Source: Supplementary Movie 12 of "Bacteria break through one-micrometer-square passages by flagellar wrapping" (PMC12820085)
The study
The authors examine how bacteria move in very confined spaces, using Caballeronia insecticola, a stinkbug gut symbiont with flagella at one cell end. They built a PDMS microfluidic device (Q-1D) with straight channels about 1 µm wide and deep, mimicking a narrow passage in the host gut.

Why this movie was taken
To see flagella directly while a cell moves in a channel; a companion movie shows Salmonella enterica. No mutation is stated for these cells. Cells were labelled with an amine-reactive fluorescent dye that makes the flagellar filaments visible, and suspended in buffer with 0.4% methylcellulose. Fluorescence microscopy, 20 ms interval; area 18.6 × 3.9 µm. Two parts play in sequence: a card reading "Original" opens the file, and the first half is fluorescence only; the second repeats the same sequence with a magenta overlay marking the channel boundaries (fluorescence in green). A number printed at upper left appears to be time in seconds.

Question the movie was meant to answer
How are the flagellar filaments arranged relative to the cell body in the channel, and how does this relate to the cell's movement?

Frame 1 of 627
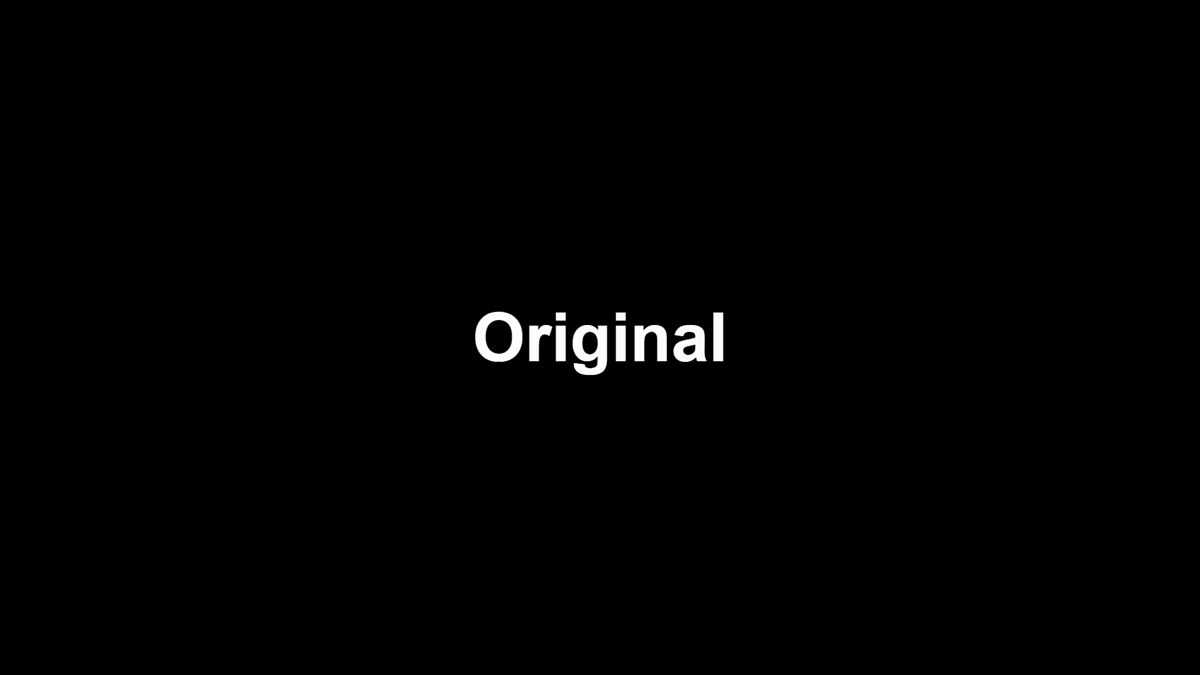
Caballeronia insecticola swims with a tuft of helical flagellar filaments anchored at one cell pole. In related polar-flagellated bacteria, each filament is turned through a flexible hook by a membrane-embedded, ion-driven rotary motor, and the filaments bundle into a propeller. Turning one way, the bundle trails and pushes the cell; after a motor reversal it can pull from the front, or fold back and wrap around the body, so that the cell advances somewhat like a screw. Wrapping has been reported in this symbiont and in several other polar-flagellated species.

Here the cell is confined to a channel about 1 µm wide, barely broader than a typical rod, as in the narrow passage of the stinkbug gut. Walls that close should raise drag on the body and leave little room for a free helix, so where the filaments sit probably decides how well thrust becomes forward movement. The amine-reactive dye labels exposed surface proteins, flagellin included, so body and filaments can be followed together, and the methylcellulose raises the medium's viscosity.

The opening frame is only the "Original" card, with no cell in view, so whether the bundle trails, leads or wraps, and whether the cell is moving, is still unknown.

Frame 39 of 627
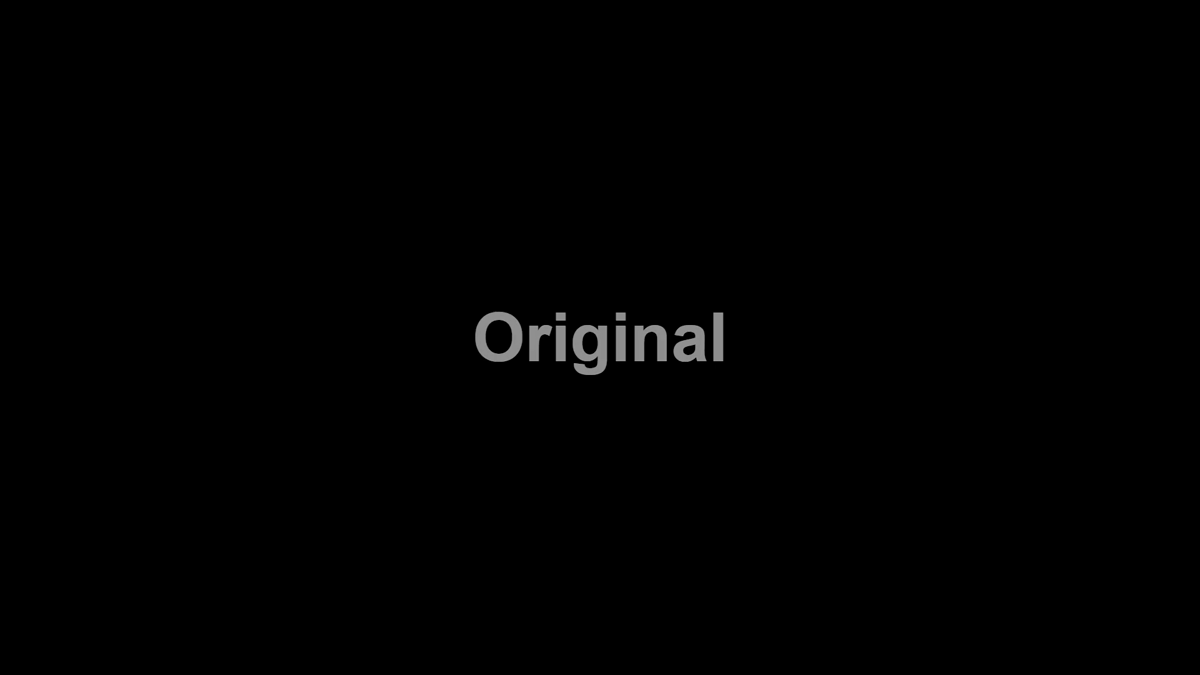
The bacterium has not yet come into view: only the title card is showing, now fading out, so this interval says nothing about how the cell moves or where its flagella sit, and the earlier open question stands.

When the recording starts, the side of the body on which the filaments lie relative to the direction of travel will separate the possibilities. A bundle extending behind the advancing pole would mean the cell is being pushed, one extending ahead would mean it is being pulled, and labelled filaments lying along the body, with little or no free tail, would point to wrapping. Flagellar motors in other bacteria commonly turn at about a hundred revolutions per second or more, so at 20 ms per frame a fast-turning helix would probably blur or alias; filament position and cell displacement should be more reliable evidence than apparent rotation.

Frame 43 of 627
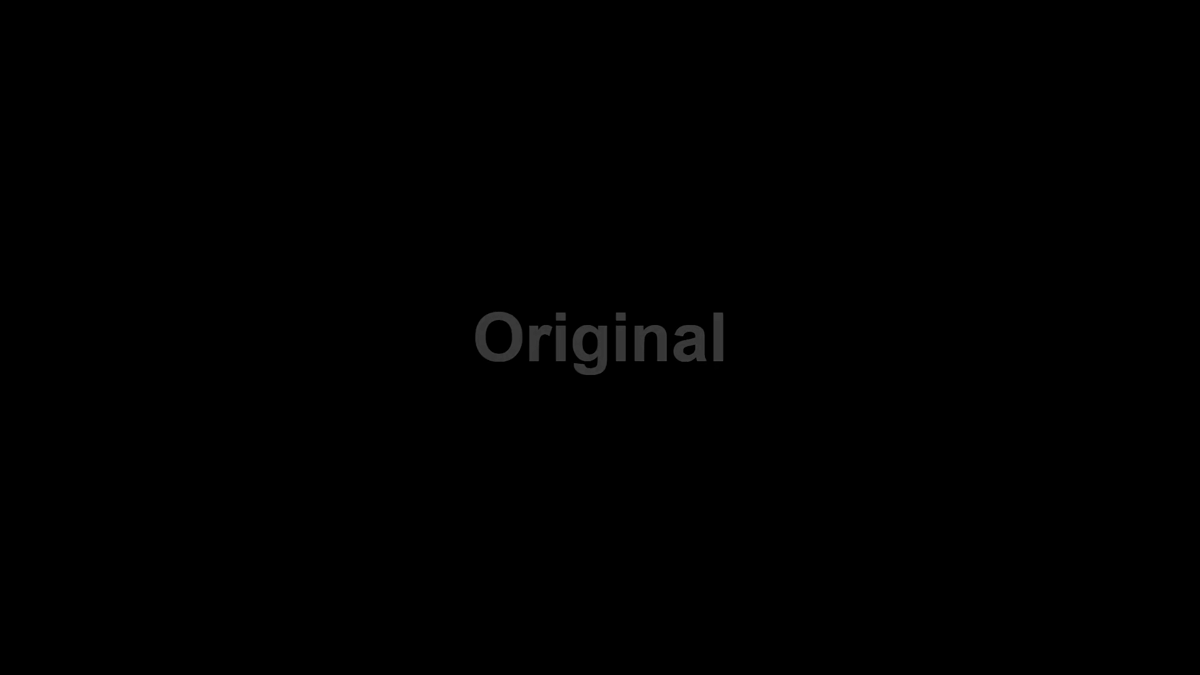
The bacterium is still out of view: the title card has only faded further, so these few frames carry no evidence about the cell, its filaments or its movement. The dimming belongs to the card and is not loss of dye signal.

The choice between a pushing, pulling or wrapped bundle therefore stays open. One refinement for when the cell appears: because all the flagella of this species arise at one end, finding the pole where the filaments attach should tell us which end leads. That matters in a channel this narrow, where the cell probably cannot turn around, so a change of travel direction would more likely come from motor reversal or a rearranged bundle than from the body swinging about.

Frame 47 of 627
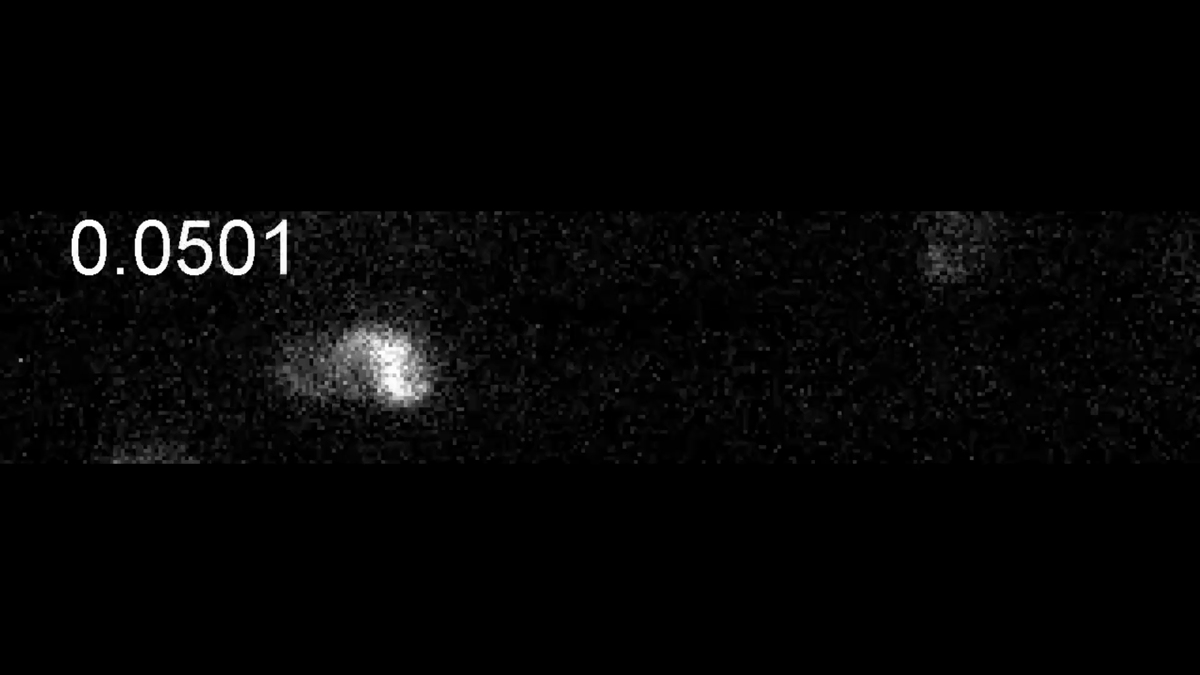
The labelled bacterium is now in view, and its dyed surface is concentrated toward one end: a bright, slanted band crosses the body there and arches back into a dimmer stretch, the whole signal being only about 2.4 µm long. A slanted, curved band is what a turn of helical filament around the body would produce, with many dyed flagellins stacked in the bundle, so this is a first hint of wrapping. No long free helix is evident beyond either end.

One exposure cannot settle it. The bright part could instead be a compact tuft at the flagellated pole, with the dimmer part being the body or a blurred, rotating filament. A free filament could also be too faint or too fast to register. With no earlier view of the cell, its direction and speed remain unknown, so it is unclear whether the bright end leads or trails. Fainter patches to either side probably belong to other cells or attached material outside this channel.

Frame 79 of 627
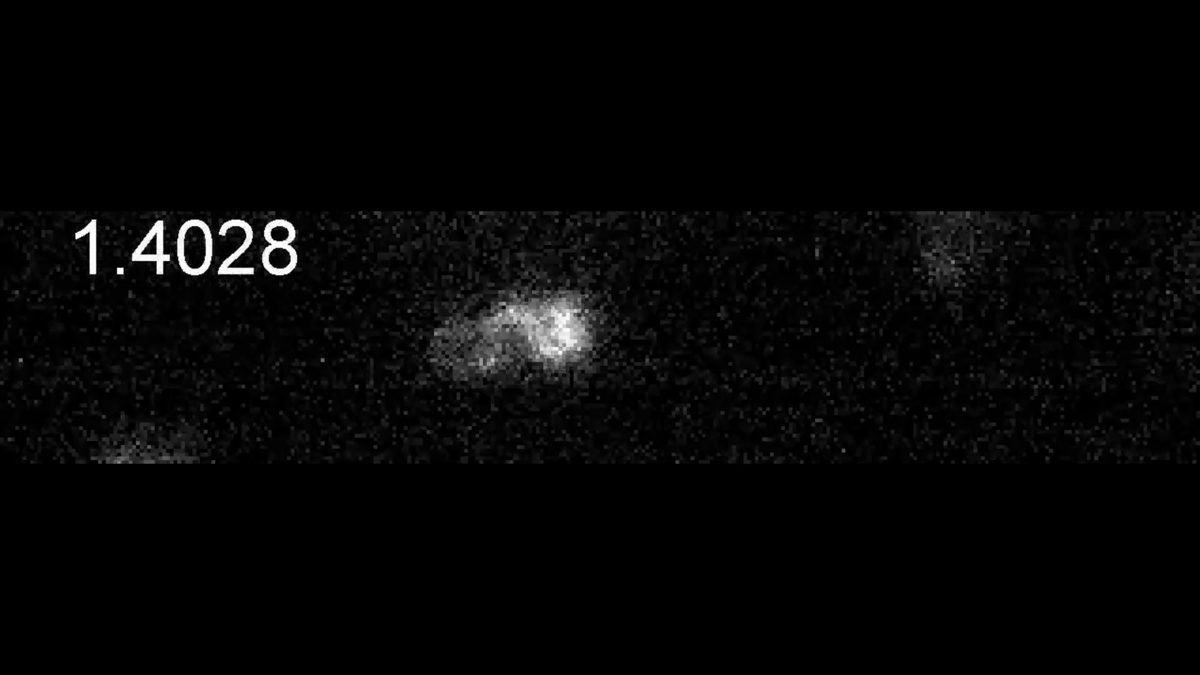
The bacterium is advancing along the channel with its brightly labelled end in front, covering about 2.5 µm in 1.35 s, or nearly 2 µm/s, without reversing. That is slow for a flagellated swimmer. The close walls and viscous medium probably add drag, but they are not the whole reason: another labelled cell of this species, filmed by the same authors in such a channel with 0.4% methylcellulose, covers 7 to 8 µm/s. This cell probably also makes less thrust, for example from an incomplete wrap or slower motors.

While it travels, the label over the front half keeps rearranging: the slanted band becomes a broad patch, then two bands, and finally an arch reaching back into a dimmer loop over the rear. The dyed filaments are therefore probably turning around the body, which strengthens the earlier hint of wrapping. The flagellated pole would then lead, with filaments folded back over the cell and rotating against the fluid near the wall to drive it forward.

No free bundle is visible trailing behind, which argues against ordinary pushing, and no helix extends ahead, though a compact pulling tuft remains possible. Rotation rate and handedness cannot be read at this sampling, and flow through the channel is not independently excluded.

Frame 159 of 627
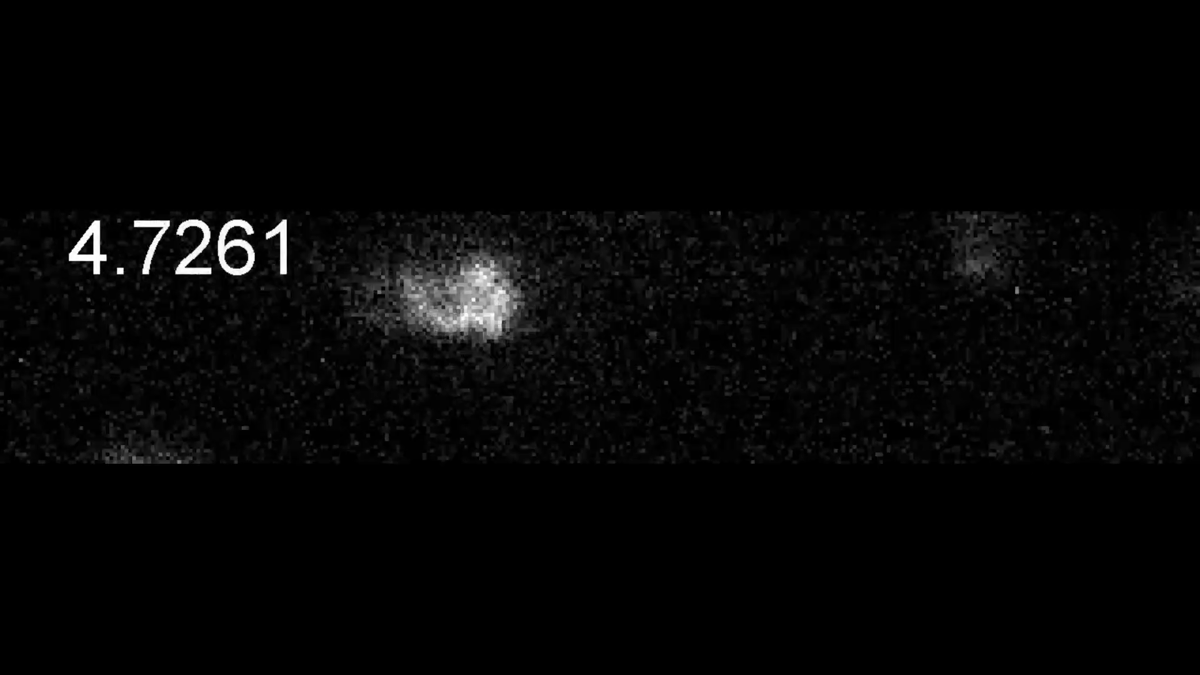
The bacterium unwraps its flagellar bundle, backs up, then gathers the bundle around its body again. From about 1.7 s the bright label resolves into a wavy filament that already reaches out beyond the previously leading end of the dim body. That places the flagellated pole in front during the first run, as suspected, and makes wrapping there much more likely than a pulling tuft.

The rear stalls until about 2.3 s while the bundle lengthens. The body then retreats about 2 µm by 4.2 s, at a mean of 1.2 µm/s and a peak near 1.5 µm/s around 3 s, with the flagella trailing: ordinary pushing, probably after a motor reversal. The return is abrupt. Between about 4.3 and 4.55 s the free helix collapses onto the flagellated half, starting next to the pole while its far end is still free, and the body begins moving forward at once, by about 0.6 µm up to 4.73 s. This is consistent with rewrapping, probably through a second reversal.

Around 3 s the tilted body and bundle together span over 2 µm sideways, mostly because the free helix slants away from the body, so the flagella then reach further to the side than a 1 µm channel should allow.

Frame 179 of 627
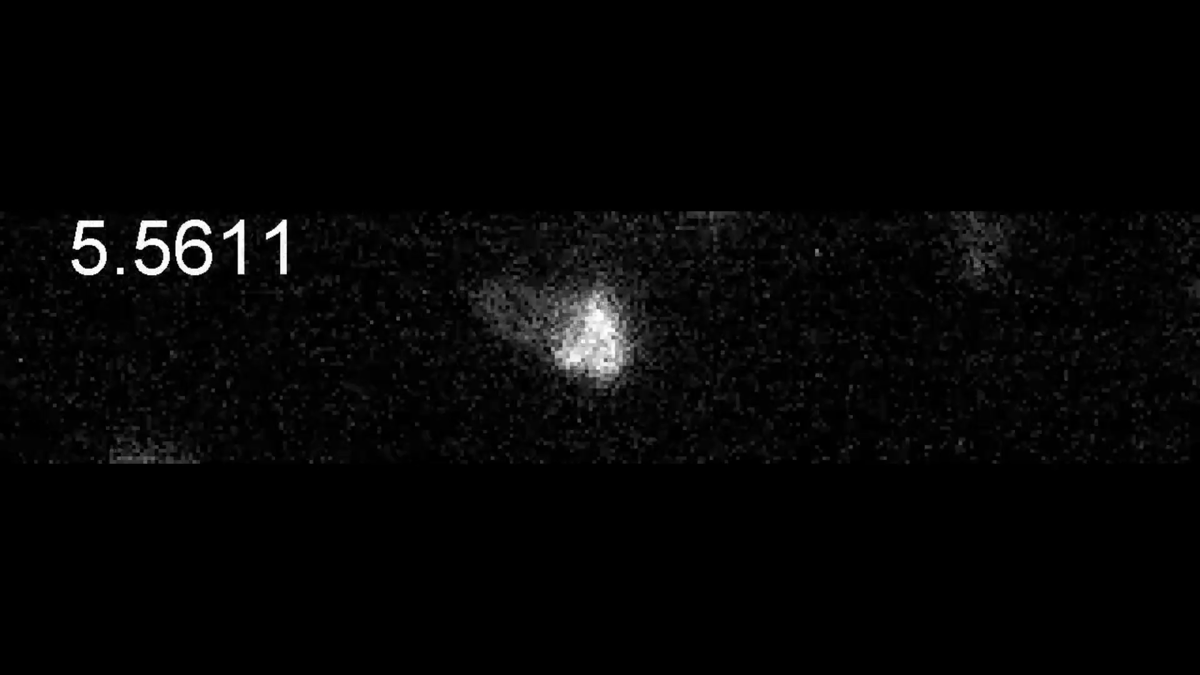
The bacterium runs forward again with its flagellated pole leading and its filaments gathered around the front half. Its rear advances about 1.9 µm in 0.83 s, a little over 2 µm/s. That is at least as fast as the first run and about twice the mean backing-up speed, so the likely rewrapping has restored the earlier forward mode.

No free helix reaches ahead of the cell or behind it. The dyed bundle forms a compact mass wider than the dim rear body, and it shifts between a broad patch, slanted bands and a wedge. Probably the folded filaments are turning around the body and driving it forward, although a compact tuft pulling at the front could look similar at this resolution. The rear half carries little label, so any wrap appears partial.

The body also tilts and its front drifts sideways by about 0.6 µm, so the cell does not fill the width available to it and has some room to swing. Steady flow alone would not explain the earlier retreat followed by this renewed advance.

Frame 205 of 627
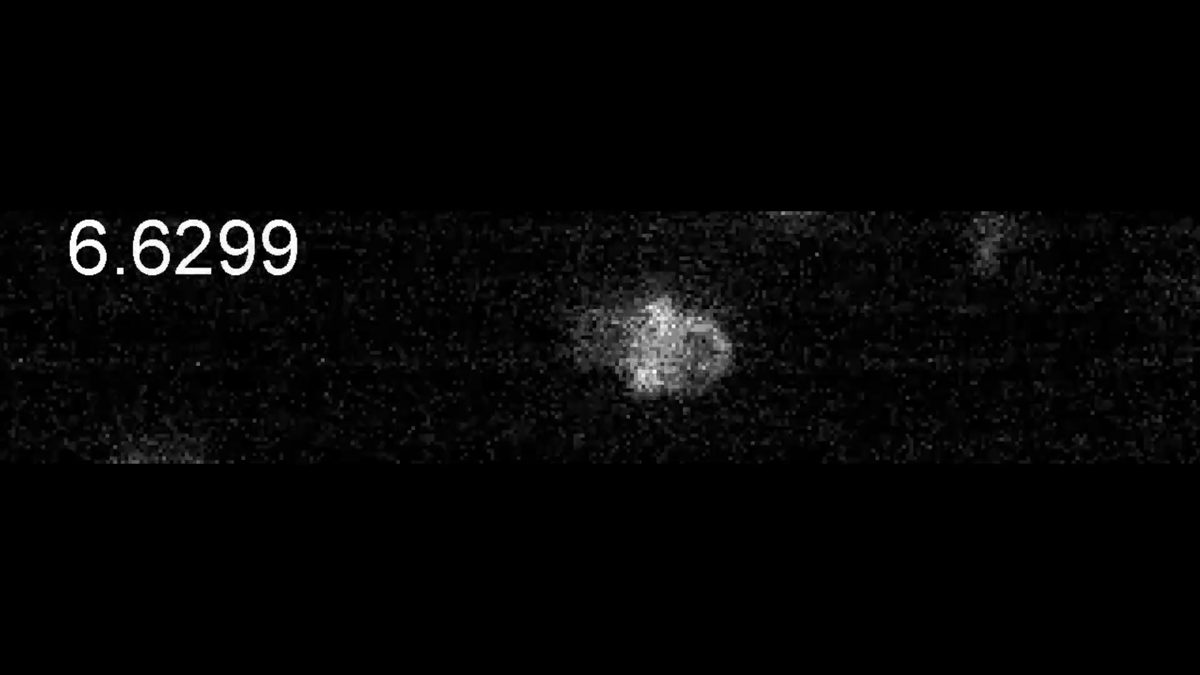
The bacterium keeps advancing with its flagellated pole in front, but it slows down. Its rear moves forward about 1.6 µm in 1.07 s, at over 2 µm/s until about 6.05 s and only about 0.6 µm/s after that, with no reversal. The body also swings from a tilt toward alignment with its path. The slowing may come from extra drag as the gathered filaments near a wall, or from a less effective bundle; the label also becomes more spread out and less bright at its peak as the cell slows, which fits a loosening bundle.

The filaments stay gathered over the front half, appearing in turn as two bands, one oblique arc, a diffuse patch and a fork. At the end, a faint loop rounds the leading pole ahead of a transverse band. Such a loop is expected where filaments leave the pole and bend back around the body, favouring partial wrapping, but a coiled tuft just ahead of the pole or the labelled pole's outline could look alike. No free bundle trails behind.

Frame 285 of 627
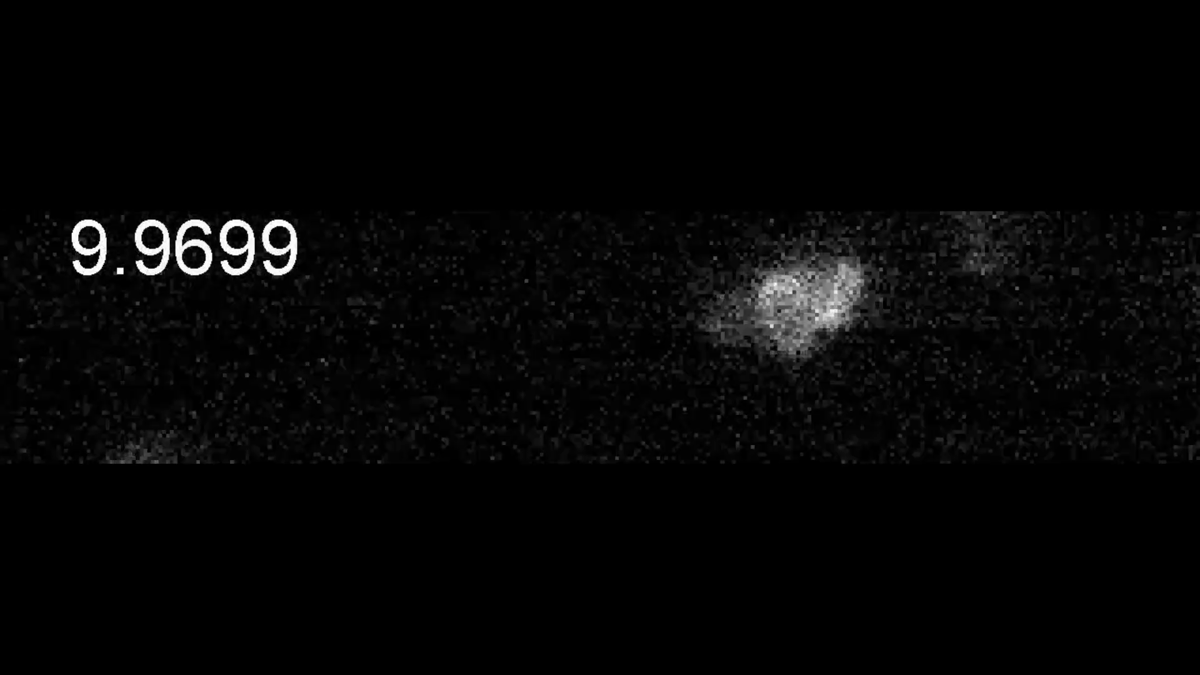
The bacterium stops, lurches forward and slows again as its filament bundle opens and regathers, with its flagellated pole in front throughout. Its rear advances about 2.2 µm in 3.3 s, but unevenly: it makes no net progress from about 7.05 to 8.15 s, gains about 1.2 µm in the next half second or so, then creeps at about 0.3 µm/s until 9.5 s before recovering to about 1 µm/s.

During the standstill the label spreads along most of the cell, with a hooked front and a narrow, curved rear, and holds almost the same shape for nearly a second; near 8.0 s the front hook is an open loop with a dark centre. The lurch begins when this loop and the rear tail suddenly collapse into a compact front mass. The label then opens again, and from about 8.8 to 9.5 s it is a ring nearly 2 µm across, ahead of the dim rear body, again nearly unchanging. By 10.0 s it is compact and banded.

Filaments that hold their shape while the cell stalls suggest that the bundle was turning very slowly or was snagged, and that thrust returned when it broke free. A paused motor would look the same, and a fast rotation frozen by the sampling is not excluded.

A ring this wide is probably filament in a loose coil at or around the leading pole. This weakens my picture of a steady, close-fitting wrap and keeps a coiled leading tuft possible.

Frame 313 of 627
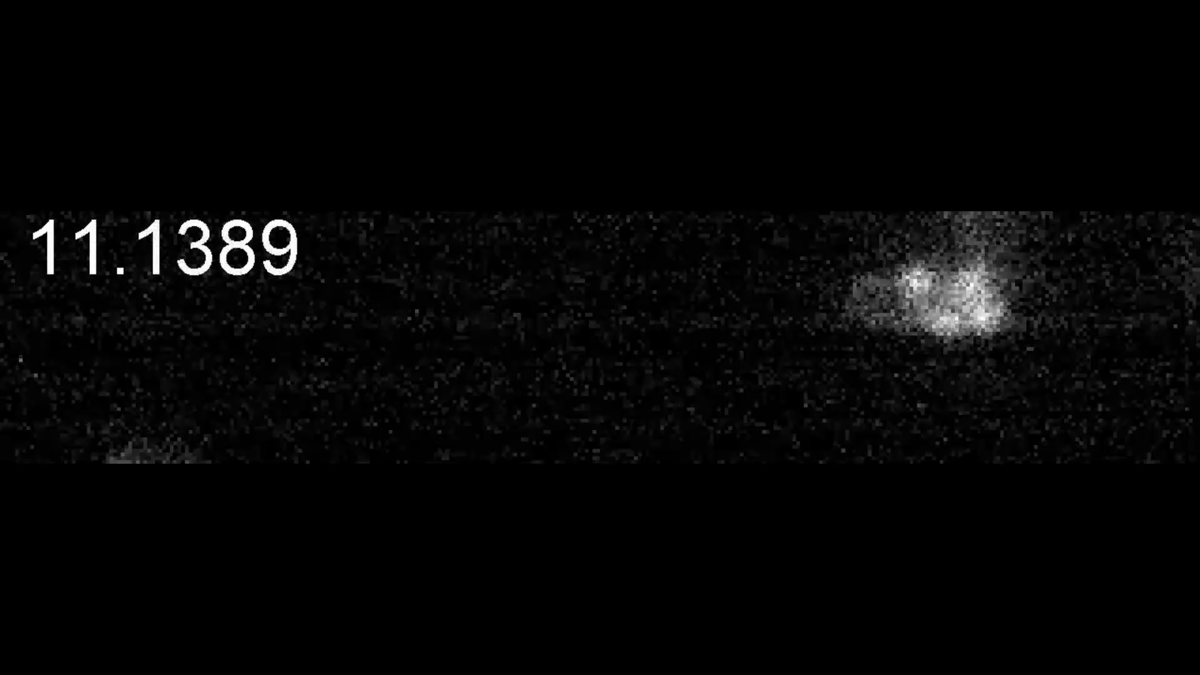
The bacterium recovers its faster forward run with its flagellated pole still leading: its rear advances about 2.2 µm in 1.17 s, close to 2 µm/s, without pause or reversal. This is about three times the mean speed of the preceding slow stretch.

Its filaments are also held closer. At 10.3 to 10.6 s the label zigzags along nearly the whole cell, including the usually dim rear half, as a helical bundle crossing the body more than once would. This favours wrapping over a coiled tuft confined to the leading pole. By 10.8 to 11.0 s the label has gathered into a compact mass at the front, then it opens into bands again, so the wrap's extent probably varies while thrust continues.

The labelled region is now about 1.2 µm wide, against nearly 2 µm for the earlier ring, and the body stays aligned with a straight path. With blur, that fits a cell and bundle travelling inside a 1 µm channel.

